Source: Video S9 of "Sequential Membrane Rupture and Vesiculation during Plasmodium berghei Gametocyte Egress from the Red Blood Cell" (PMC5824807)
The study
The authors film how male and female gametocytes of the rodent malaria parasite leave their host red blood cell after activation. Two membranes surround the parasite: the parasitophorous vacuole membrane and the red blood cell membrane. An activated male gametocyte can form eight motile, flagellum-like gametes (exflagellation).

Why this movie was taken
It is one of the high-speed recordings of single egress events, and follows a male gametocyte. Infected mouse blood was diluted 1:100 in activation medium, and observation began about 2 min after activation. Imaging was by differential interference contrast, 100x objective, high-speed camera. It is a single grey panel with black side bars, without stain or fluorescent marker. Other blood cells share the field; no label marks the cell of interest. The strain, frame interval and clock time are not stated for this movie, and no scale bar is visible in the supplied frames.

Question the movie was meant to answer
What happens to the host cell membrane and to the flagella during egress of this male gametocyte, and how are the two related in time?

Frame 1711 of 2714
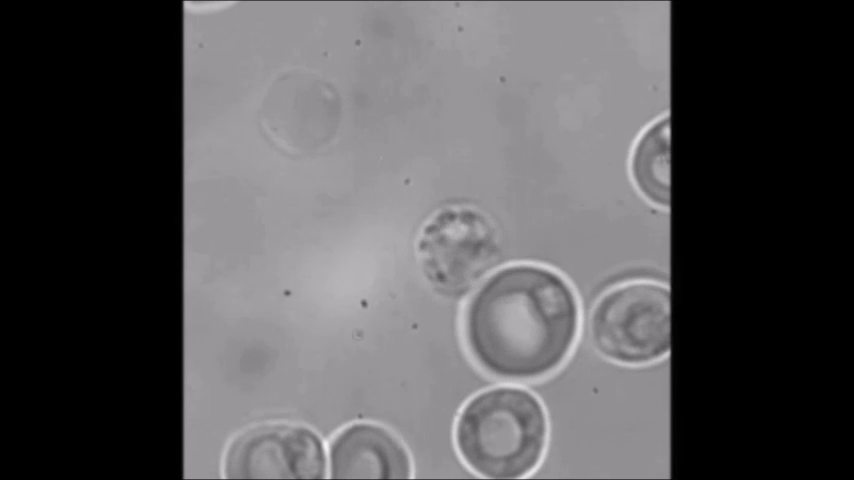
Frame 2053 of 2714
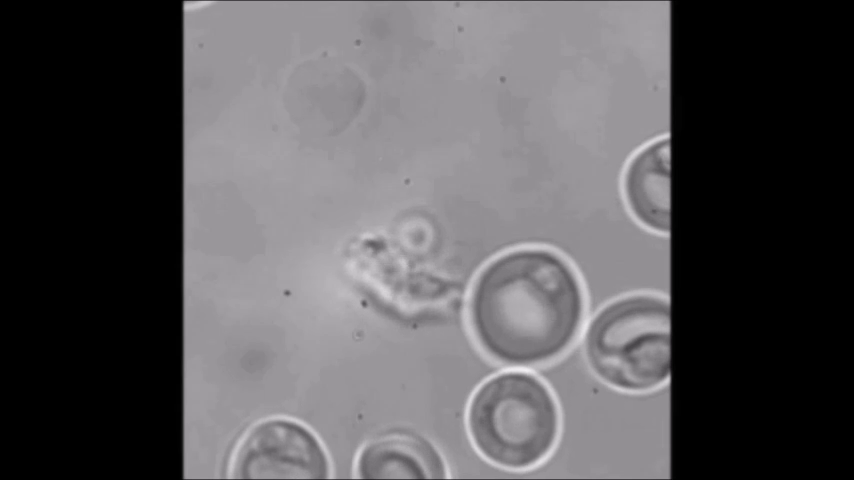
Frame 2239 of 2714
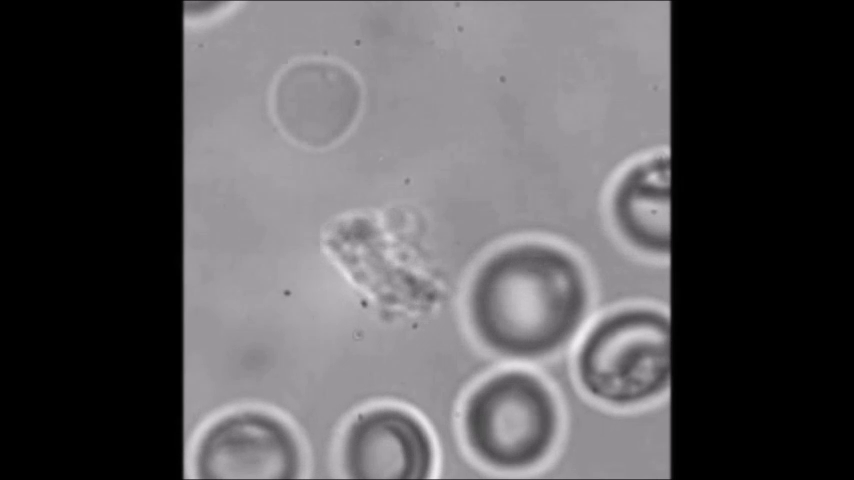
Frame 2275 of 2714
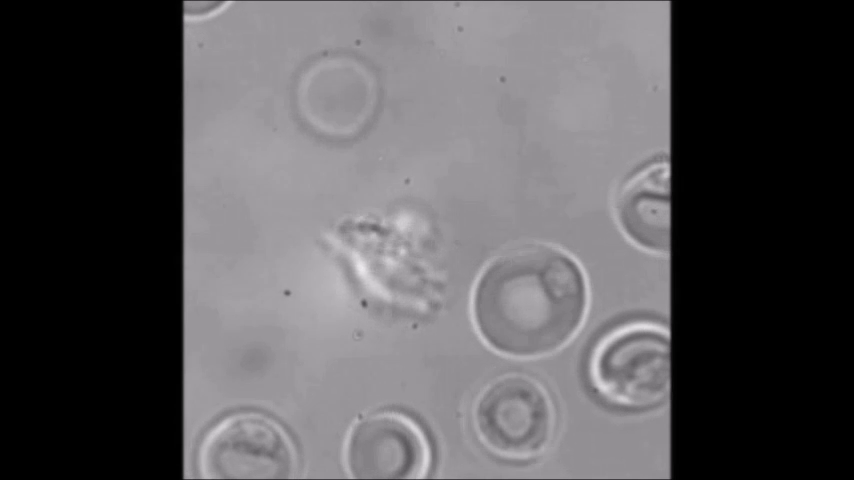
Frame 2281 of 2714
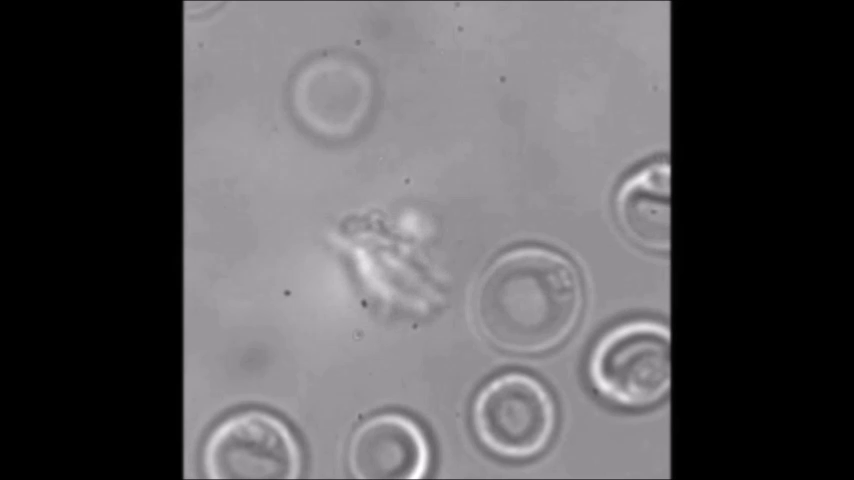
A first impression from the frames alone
The envelope seems to open asymmetrically, gathering into an edge band on one side while a ring-shaped body rounds up on the other. Seen: the smooth contour gathers into a crescent along one side at about frame 1860, and a thick band lies along that long edge until about 2170. A ring-shaped body appears on the opposite side by about 1910 to 1938. Established: red cell membrane can curl and vesiculate when other parasite stages leave. Inference: one membrane may retract or roll into the band while another piece, or the second membrane, reseals as a vesicle. That would be two fates for the envelope in one event. The band could instead be bundled axonemes or a parasite fold, and the ring a parasite bleb.

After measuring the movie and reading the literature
Band and ring are real; membranes remain unidentified
In one male malaria parasite leaving its red cell, a band forms along one edge and a round body on the other side, but without a membrane label the movie cannot show that either is a piece of the old envelope, and round bodies like this one are already described by the authors.

A male gametocyte must shed two membranes before its flagella can leave. The first reader saw, in Video S9, a band along one edge and a ring on the opposite side, and proposed two fates for the envelope: one piece rolled up, another resealed.

The test that would decide this, separate labels for the two membranes, cannot be run on an unlabelled movie. What follows concerns one cell.

Both features are there. The contour is round until frame 1816. A lobe swells at the upper right by 1821, a bright/dark line starts along the lower-left edge at 1826-1836, the upper-right outline fades at 1846-1861, and a cap there becomes a ring by 1906-1911. The segmented area grows from 6606 to 10285 pixels. The change is one-sided and starts before the claimed frame 1860. I saw no free edge sweeping into the band.

Refocusing after frame 2225 gives a partial test. The outer fringe of the band is dark in 21 of 22 frames at low focus index and bright in 38 of 38 at high index. The opposite edge inverts too, less cleanly. So the band's light or dark look is set by focus, and the microscope was not refocused when the band arose. But inversion would also be expected of a rolled membrane. And one result went against my first reading: the band side keeps about twice the contrast of the right side at all focus settings, with a bright inner streak, so it does not vanish in focus. A thicker parasite edge is my leading explanation (55%); a retained membrane (20%) and bundled axonemes (20%) remain open.

The ring is a real rounded body. It lasts to the end and changes with focus (rho -0.93, 12 positions), as the neighbouring ghost does. Round bodies lie beside the parasite in 4 of 5 other movies opened. The paper names such bodies PVM or RBCM vesicles and shows both by antibody. A bleb is possible.

A one-sided band with an opposite ring was found in 0 of 5 other movies. The source paper already gives a single pore on the vesicle side in males and later vesiculation, and a folded red-cell membrane beside one female, but does not describe this band and ring. The nearest outside paper opened, PMC9338275, reports unwrapping of the host membrane in P. falciparum males.

Verdict: observation confirmed in one cell; the vesicle half is plausible and known in kind; the rolled-band half is untested.

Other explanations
BAND: (1) RBCM retained or rolled along the far edge (about 20%). For: opposite the side that opens; persistent extra contrast and streak; SEM sheet over a cell in Fig. 8e. Against: no moving free edge; a rolled rim should lie at the pore; the folded RBCM of female 2 in Fig. 1g sits apart from the gamete; the authors did not unequivocally detect curling. (2) Axonemes bundled under the edge (about 20%). For: male cell, elongated bright streak and internal filament-like lines at middle focus. Against: the first band follows a smooth round contour. RING: (3) parasite cytoplasmic bleb (about 30%). For: grows as a cap from the cell and is refractile. Against: the sibling bodies. (4) The older internal bright patch pushed out (about 10%). For: near that side to 1846. Against: tracked patch falls from 36 to 13 grey levels by 1861 and continuity is lost. WHOLE EVENT: (5) contour lost only by turning (about 10%): does not explain the area rise and lasting ring.

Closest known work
Nearest: PMC5824807 (source, opened): asymmetric pore, vesicles on the pore side, open RBCM on the other; what it leaves is only the description of this band and ring in S9. PMC9338275 (opened, passages): P. falciparum males, erythrocyte membrane 'unwrapping' with the parasite partly left inside; asymmetric opening, no band with vesicle. PMC4233320 (opened, passages): red-cell ghost curling, buckling, eversion, vesiculation, and a summary of merozoite egress; the claimed rolling, not in gametocytes. PMC8853644 (opened, passages): P. falciparum male egress through a pore by one spindle pole. PMC7349110 (opened, passages): scores PVM and RBCM rupture in P. berghei males. PMC4194377 and PMC9441640: search results only.

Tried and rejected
My earlier statement that the band almost vanishes at middle focus and is mainly optical: withdrawn after the per-frame test. Refocusing as cause of onset: rejected. Ring as a transient halo: rejected, it lasts several hundred frames and moves with the cell. Sector-gradient timing of the first gap: weak (upper right 8.0 to 4.6, lower left 3.5 to 4.7 between 1811 and 1821), not used. Tracking the bright patch into the ring: continuity lost. Ring against ghost contrast as a measure of content: size and height differ, not used. The S8 sheet failed in a check and was redone in a check.

